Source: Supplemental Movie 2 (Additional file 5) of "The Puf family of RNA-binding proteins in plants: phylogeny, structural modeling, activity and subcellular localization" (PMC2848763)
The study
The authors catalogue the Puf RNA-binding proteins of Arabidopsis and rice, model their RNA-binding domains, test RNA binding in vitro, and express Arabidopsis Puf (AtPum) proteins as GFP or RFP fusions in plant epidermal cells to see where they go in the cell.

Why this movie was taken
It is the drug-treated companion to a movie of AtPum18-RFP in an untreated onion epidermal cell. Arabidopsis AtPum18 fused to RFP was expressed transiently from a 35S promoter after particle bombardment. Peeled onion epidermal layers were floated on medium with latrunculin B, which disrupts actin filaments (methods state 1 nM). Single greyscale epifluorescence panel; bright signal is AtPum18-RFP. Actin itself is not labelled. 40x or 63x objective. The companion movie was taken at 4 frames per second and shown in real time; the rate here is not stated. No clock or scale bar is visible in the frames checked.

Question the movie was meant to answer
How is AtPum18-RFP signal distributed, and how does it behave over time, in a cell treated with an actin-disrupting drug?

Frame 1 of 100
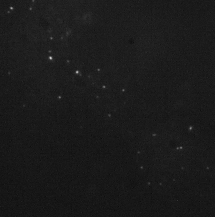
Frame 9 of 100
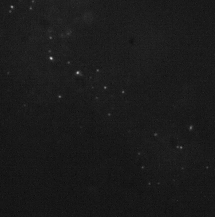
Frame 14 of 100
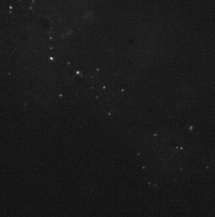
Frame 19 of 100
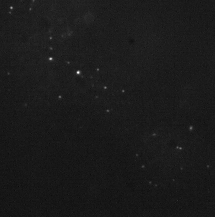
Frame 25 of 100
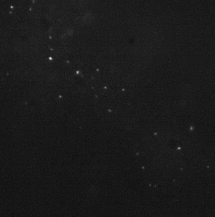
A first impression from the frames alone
A dim granule pair draws together, holds a nearly constant gap for about 60 frames, then lets go. Frames show the gap falling by about half between frames 1 and 19. It then stays at roughly 35 to 50 per cent of its starting value from about frame 25 to frame 86 while both granules shift position, and it reopens to about two thirds by frame 100. The notes record single approaches and a late widening, but not this long plateau. Two independently diffusing bodies tend to change their separation continuously. A long hold without merging suggests temporary capture: a short tether, or both granules sitting on one organelle or membrane element. It is inference that the hold is a bond rather than two neighbouring traps or chance. A reversible tether that persists in drug would have to be independent of most intact actin.

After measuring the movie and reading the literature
Two RNA granules hover apart, bond unproven
In one plant cell treated with an actin-disrupting drug, two faint RNA-binding-protein granules drew together, stayed about five pixels apart for some 60 frames and then separated, and their motions leave open whether they were softly linked or only wandered side by side by chance.

What cannot be tested comes first: there is no ER, microtubule or mitochondrial marker, actin is not imaged, and there is one event in one cell. Any cause is therefore untested.

AtPum18-RFP granules in this drug-treated onion cell jitter. All 20 granules tracked made rms steps of about 0.3-0.6 pixel per frame, above fitting error, and 17 of 20 moved subdiffusively (exponent below 0.9).

The first reader's observation is real. The two lowest granules closed from 11.5 to about 5 pixels by frame 16, kept a mean gap of 5.0 pixels (SD 0.55) over frames 25-86, and stood 8.4 pixels apart at frame 100. Drift, splicing and lost signal do not explain it. The hold is tight to about frame 77, then looser.

Does the gap mean a bond? The proposed test asked for correlated steps, and there are none: r = -0.01. That excludes a rigid link. It does not exclude a soft one, because a simulated spring also gives almost no single-step correlation. The raw steadiness is ordinary: 39 of 190 pairs have an equally steady 62-frame stretch, distant ones included, and 6 of 8 close pairs in the untreated companion movie are as steady.

Scaled for mobility, the picture changes. The gap varies half as much as independent motion predicts, the lowest value of 190 pairs, and only this one of 10 close pairs stands out. A pair at the image edge, tracked separately, behaves similarly. Matched subdiffusive simulations reach the gap SD in 4-5% of runs and the scaled measures in 1-2%. These results speak against pure chance. But distant pairs sometimes match most of these measures (1-4 of 143), the pair and window were chosen for steadiness, and removing linear trends weakens the effect. Shared creep of the cytoplasm is a poor alternative: neighbours moved 4 right and 5 left.

My judgement (inference) is nearly even: no specific link 0.5, soft or indirect coupling 0.42. Independence from actin cannot be claimed; the listed dose is 1 nM.

The source paper reports only that movement ceased. Reversible anchoring of RNA granules to ER is known in human cells, and plant Golgi bodies stay attached to ER in latrunculin B. If linked, this pair would be a plant Puf version of a known kind. A useful follow-up is many pairs chosen before measuring, a known frame rate, and an ER marker.

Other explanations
1. Soft or indirect coupling (flexible tether, or shared ER tubule, organelle or elastic patch), about 0.42. For: lowest of 190 pairs on gap SD ratio; reversion slope -0.44 against an all-pair 5th percentile of -0.38; drift-corrected step correlation 0.34 at lag 8, 96th percentile. A simulated soft spring gives lag-1 correlation near 0 and gap SD near 0.6, so missing step correlation does not exclude it. Against: 1 event; lag-1 correlation -0.01; x correlation falls from 0.69 to 0.42 and the lag-32 ratio rises to 0.47 after detrending; post-hoc window; the other close pairs tracked first (9 of 10) show nothing similar. The needed marker test (ER, microtubule, mitochondria) cannot be run.
2. Rigid link or one two-lobed body, below 0.02. Excluded by step correlation near 0; the same statistic reads 0.74 in a dim companion pair, whose fit was not independently checked.
3. Free Brownian motion, about 0.02: 0.7% of simulated pairs reach the SD.
4. Artefact of tracking, drift, bleaching or splicing, about 0.03.
5. Two separate fixed traps, about 0.02: both shifted right by 2-3 px.

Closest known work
Nearest, PMC10088059 (opened by passages): P-bodies in human U-2 OS cells are tethered to ER tubules, about 46% stably for a 2 min movie, others recruited and released. Same: RNA-protein granules with reversible attachment to a membrane support. Differs: animal cells, ER labelled, granule-to-ER contact and not a spacing between two granules, no actin drug. Left as new, if a link were shown: a held spacing between two plant Puf granules in drug.
PMC5853478 (opened by passages): plant Golgi bodies stay attached to ER after latrunculin B, tested with optical tweezers; several moved together with the trap. Differs: Golgi, direct force test.
PMC13680970 (opened by passages): altering one plant organelle's motility indirectly affects others. Differs: engineered motors.
PMC2848763 (source, opened): reports only arrest.
PMC7247198 (not opened, hit): nucleolar Pumilio proteins.

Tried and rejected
Single-step correlation as proof or disproof of a bond: near zero, but a soft tether also gives near zero.
Raw gap SD as proof: 39 of 190 pairs as steady; not mobility-scaled, so not disproof either.
Time-shift test: 0 of 52 shifts as tight, but 38 of 190 pairs, 31 of 143 far ones, also score zero, so it is uninformative.
Simulations at H 0.3-0.25, which make the plateau easy (13-27%): H 0.37 from the full tracks makes it rarer (4-5%).
Regional creep of cytoplasm: neighbours split 4 right, 5 left.
A visible bridge: no clear separate structure in the mean image of frames 25-86.
Slower steps as a sign of capture: steps fall from 0.6-0.9 px to 0.4-0.5 px, but PAIR2 rises to 0.71 px near frames 67-78 while still held.

